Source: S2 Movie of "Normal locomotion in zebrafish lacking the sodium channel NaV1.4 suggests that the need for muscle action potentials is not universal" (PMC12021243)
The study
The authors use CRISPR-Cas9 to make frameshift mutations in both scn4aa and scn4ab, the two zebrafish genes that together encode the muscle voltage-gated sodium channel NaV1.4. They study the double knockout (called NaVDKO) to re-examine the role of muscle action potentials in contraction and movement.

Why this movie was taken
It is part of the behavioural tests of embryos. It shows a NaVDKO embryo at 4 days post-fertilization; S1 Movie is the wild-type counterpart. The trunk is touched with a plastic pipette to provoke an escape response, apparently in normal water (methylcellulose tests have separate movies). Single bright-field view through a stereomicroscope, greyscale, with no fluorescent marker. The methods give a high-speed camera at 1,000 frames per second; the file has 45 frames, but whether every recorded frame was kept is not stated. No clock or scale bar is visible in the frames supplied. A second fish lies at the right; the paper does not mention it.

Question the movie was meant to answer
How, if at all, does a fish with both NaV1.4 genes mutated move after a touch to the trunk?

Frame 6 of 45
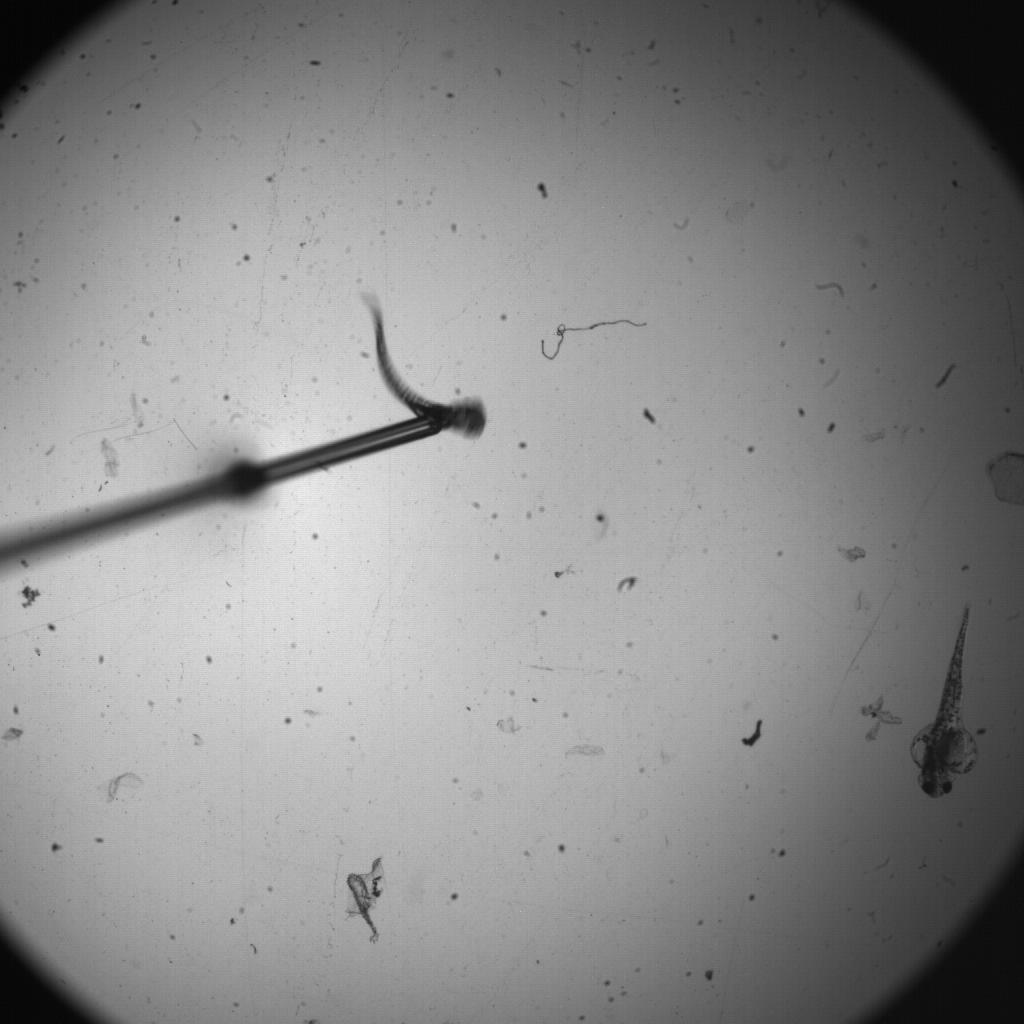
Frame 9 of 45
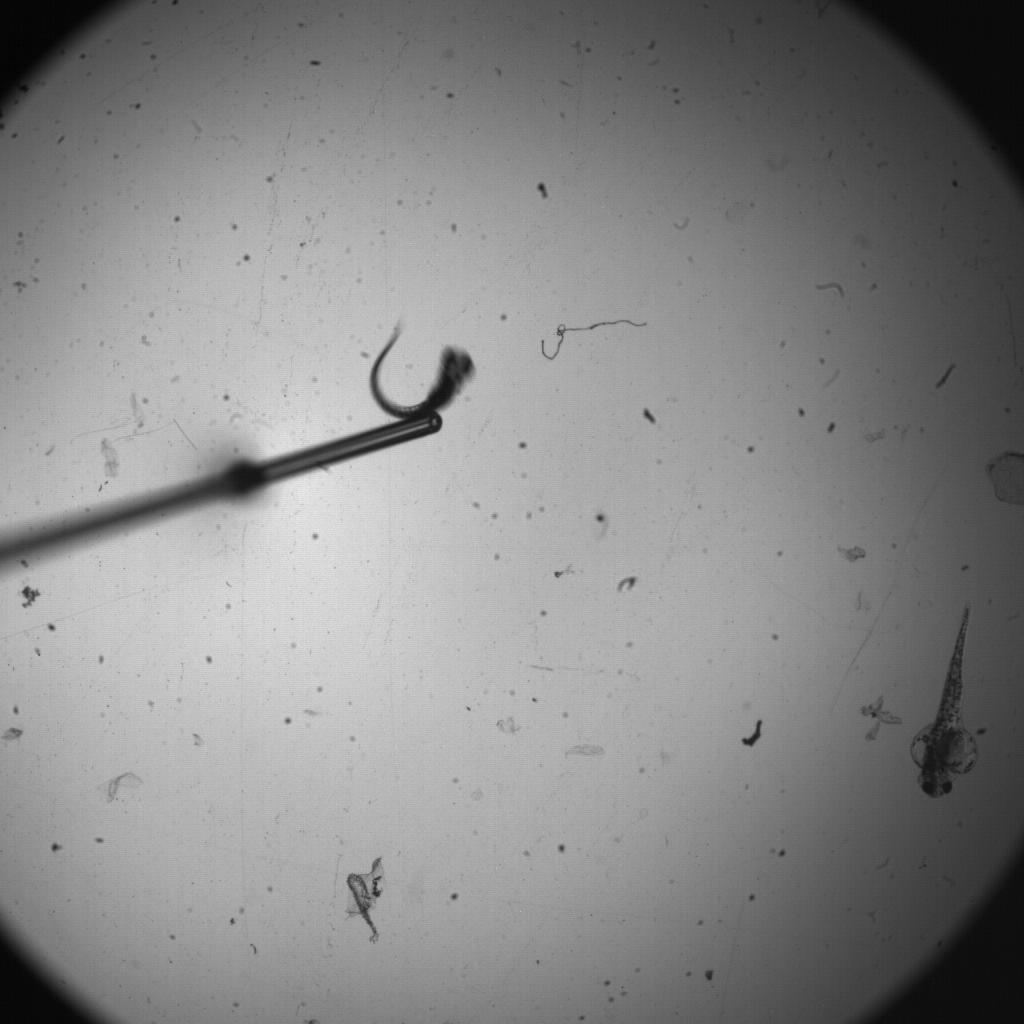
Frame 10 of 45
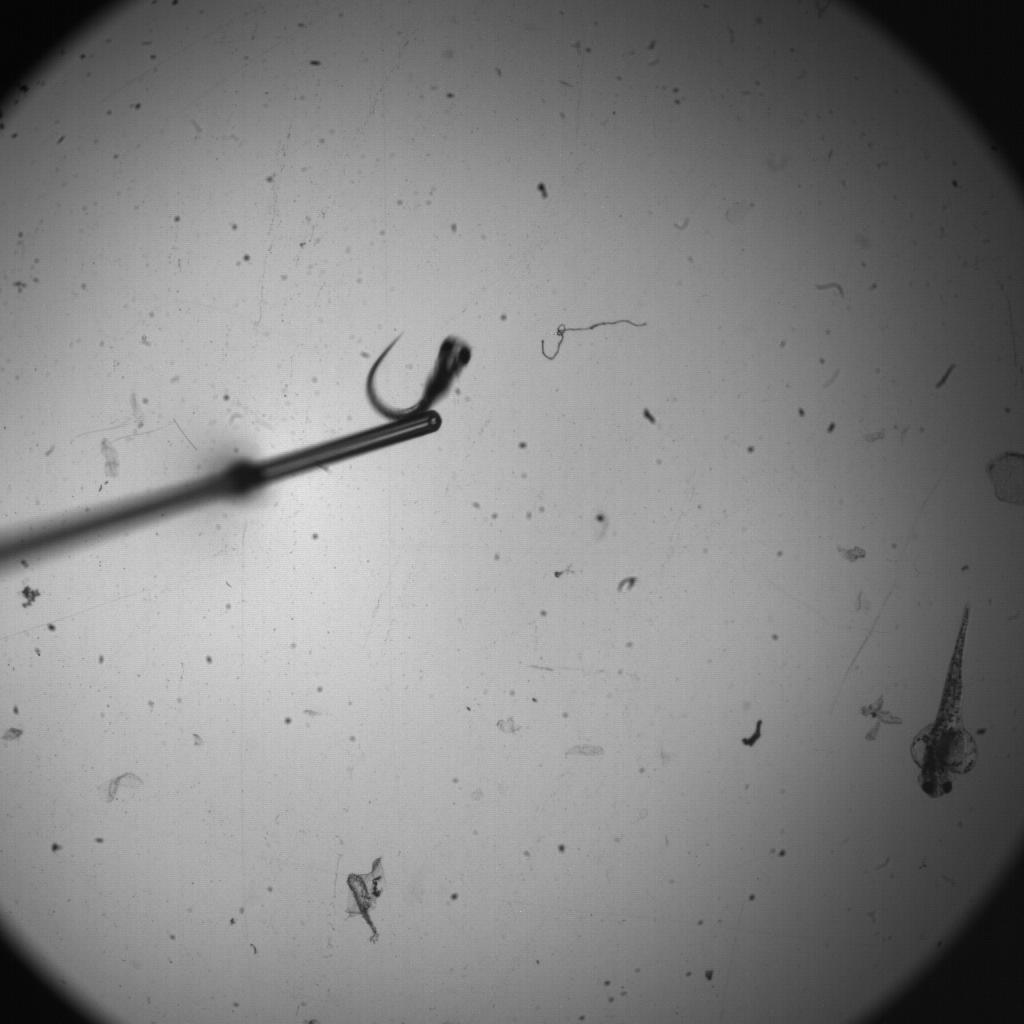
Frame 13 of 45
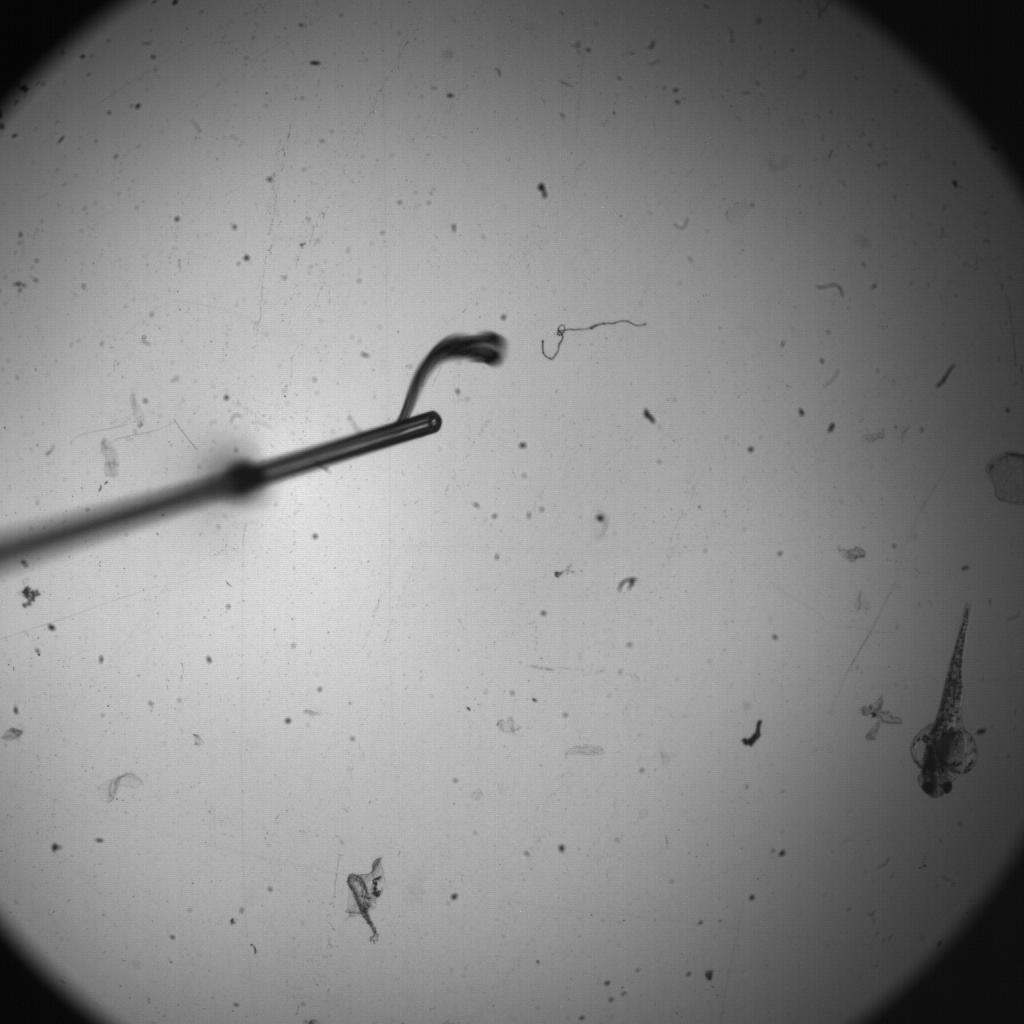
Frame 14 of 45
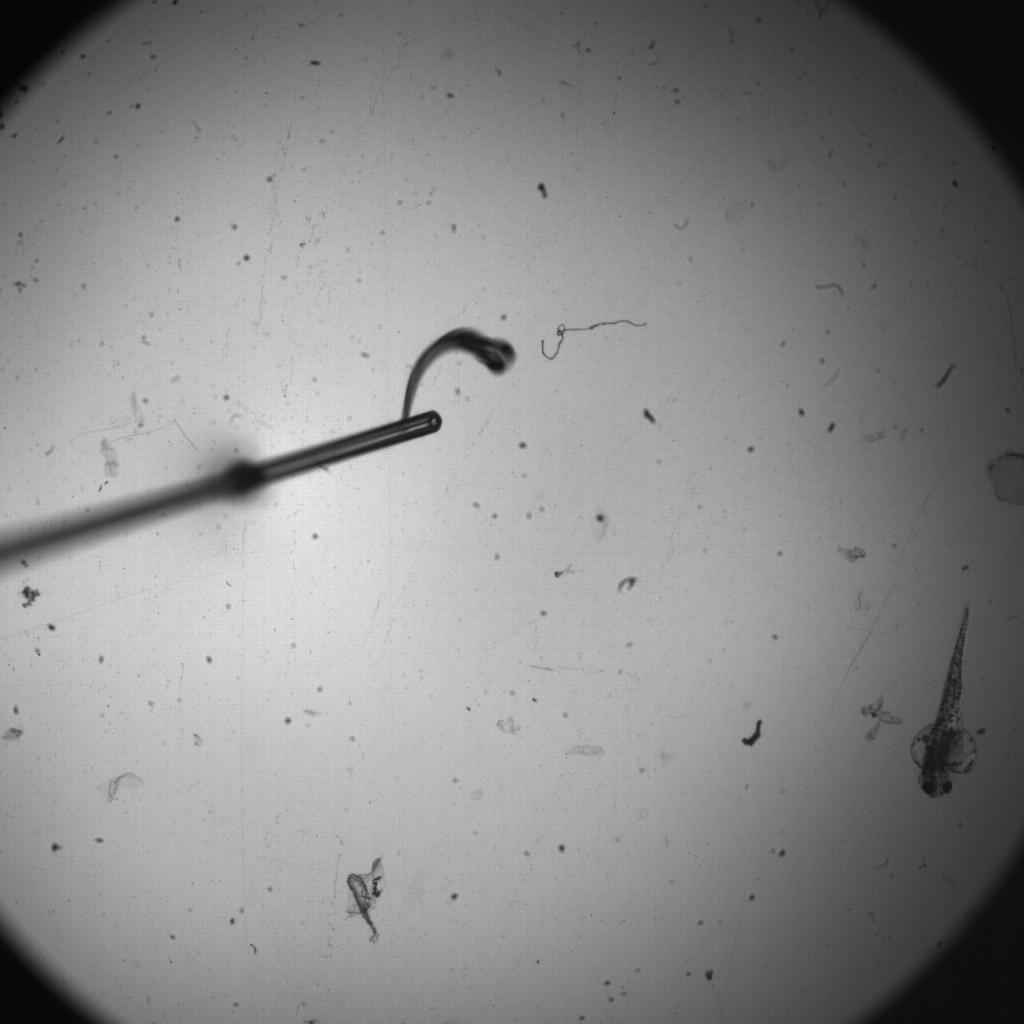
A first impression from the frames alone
Fibres mutated for both NaV1.4 genes follow a rhythm of about 70-80 cycles per second with no slowing. The frames show six alternating bends and probably the start of a seventh. Opening-flank turns start near frames 4, 18, 30 and 44, and touched-flank turns near 11, 25 and 37, so each flank repeats every 12-14 frames. The opening turn exceeds 20 degrees per frame between frames 6 and 9. At the very probable 1 ms per frame this is fast swimming. In textbook muscle, NaV1.4 action potentials provide the rapid, uniform trigger for each contraction. The inference is that synaptic depolarization at many endplates can trigger calcium release once per cycle. That the mutant moves is the study's own question; the less obvious point is that repeated timing looks intact. A residual sodium or calcium spike is not excluded.

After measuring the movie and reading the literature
Sodium-channel mutant fish keeps a normal early tail-beat
One zebrafish larva lacking the muscle sodium channel beat its tail about 70-85 times a second for about three cycles after a touch, much like one normal larva filmed the same way, and the source paper already plots this kind of rhythm in its Figure 2B.

A fish that swims by bending from side to side must switch its muscle on and off many times a second. The first reader saw that a larva without NaV1.4, the channel behind the muscle action potential, seems to do this at 70-80 cycles per second without slowing.

Two tests this needs could not be made: no one recorded single fibres at that rate, and no long mutant bout in plain water is supplied. The one longer mutant movie counts against 'no slowing'. In methylcellulose (S4) cycles lengthen from 19 to 44 ms and then cease. The wild type there (S3) starts similarly, becomes irregular and rolls, then makes small 17-20 ms beats. With one fish each and different holding, this neither shows nor excludes poorer endurance.

The early rhythm itself is real, in 1 of 1 mutant larva in water. The movie carries a clock: background light flickers every 8.33 frames, as a 120 Hz lamp should at 1,000 frames per second, agreeing with the Methods. With the pipette masked, the midline could be followed. Six alternating bends appear. Full tail cycles, peak to peak, last 13.2, 12.4 and 11.9 ms, or about 14 ms with the last bend; mid-body cycles 11.6-13.1 ms. Zero-crossings are less even (11.6-15.8 ms), and tail amplitude falls from 195 to about 72 degrees. The wild type, measured identically, gives 12.1, 13.0 and 16.6 ms. A single pair cannot say more than that early timing is alike.

The explanation offered, that many endplates depolarize each fibre enough to release calcium, is the authors' own. They found no sodium or calcium currents in mutant fibres, short fibres with about 13 release sites, brief end-plate currents, and a modelled depolarization sufficient for full activation. An independent group's adult double knockout also escapes normally (PMC12604801). A residual spike is therefore unlikely. Slow fibres alone are unlikely, since fish without working fast fibres swim much slower. That each fibre follows every beat is untested: a bend averages many fibres, and calcium frames were 41 ms apart.

Nor is the rhythm new. Figure 2B plots neck angle for three mutants and three wild types to about 43 ms, with mutant peaks about 12-13 ms apart by eye. Only first-turn angle and speed are tested; I found no beat frequency or fatigue measure. The observation is confirmed for about three cycles in one fish, and its main reading is the paper's conclusion. What remains is a small unreported number and an untested question about endurance.

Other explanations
1. Residual sodium or calcium spikes: about 8%. Against: no such currents in isolated mutant myocytes, no significant scn upregulation; cacna1ia was upregulated but negligible, with no current. For: recordings were from dissociated fibres, fast and slow not distinguished, and RNA was from adult trunk, with only one mutant.
2. Slow fibres, which naturally lack sodium current, do all the work: about 5%. Against: fish without functional fast fibres swim much slower, according to the paper; opening turn about 31 deg/ms.
3. Passive recoil after one bend: about 1%. Against: mid-body bends alternate at 50-84 deg to frame 42 and the fish keeps advancing.
4. Frame-rate or editing artefact: under 2%. Against: continuous flicker.
5. Wrongly labelled fish: about 2%. One movie cannot exclude it; group data in Fig 2C-D (n = 10 and 9) agree.

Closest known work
PMC12021243 (source, opened): the same rhythm plotted in Fig 2B and the same mechanism. Left as new: only the beat frequency in Hz for this one larva, and the unreported slowing in S4 (one fish).
PMC12604801 (passages opened): independent scn4aa/scn4ab double knockouts, adults; escape angle, maximum speed and 40 ms distance no different from controls; calcium transients resist TTX; close endplates. Differs: adults, no beat frequency in the passages read, calcium stimulation at 1 Hz or less. It cites older snakefish work in which repeated nerve stimulation gave summed endplate potentials that maintained contraction after a single spike.
PMC12180146 (passages opened): dystrophin mutants show slower tail-stroke frequency in the first 60 ms, so such a measurement can detect a muscle defect. Different gene.
PMC6328546 (not opened; abstract opening only): chloride channel ANO1 and action-potential acceleration; related question, not the same test.

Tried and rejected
The first tracker followed the pipette in early frames; discarded and rerun with the pipette masked and overlays checked. Frame differencing was dominated by lamp flicker, then used as a clock. Head x-position in methylcellulose was noisier than heading. S3 heading wraps at frames 140-146 and is unreliable from about frame 100 to 245 because the fish rolls, so no wild-type frequency is claimed there. Adult movies gave no usable clock or midline. The apparent mutant advantage in the last cycle (12-14 against 16.6 ms) and in late displacement (214 against 172 px) is rejected as a genotype effect: one fish each, and Fig 2B traces overlap. The first reader's 'no slowing' is rejected beyond three cycles.

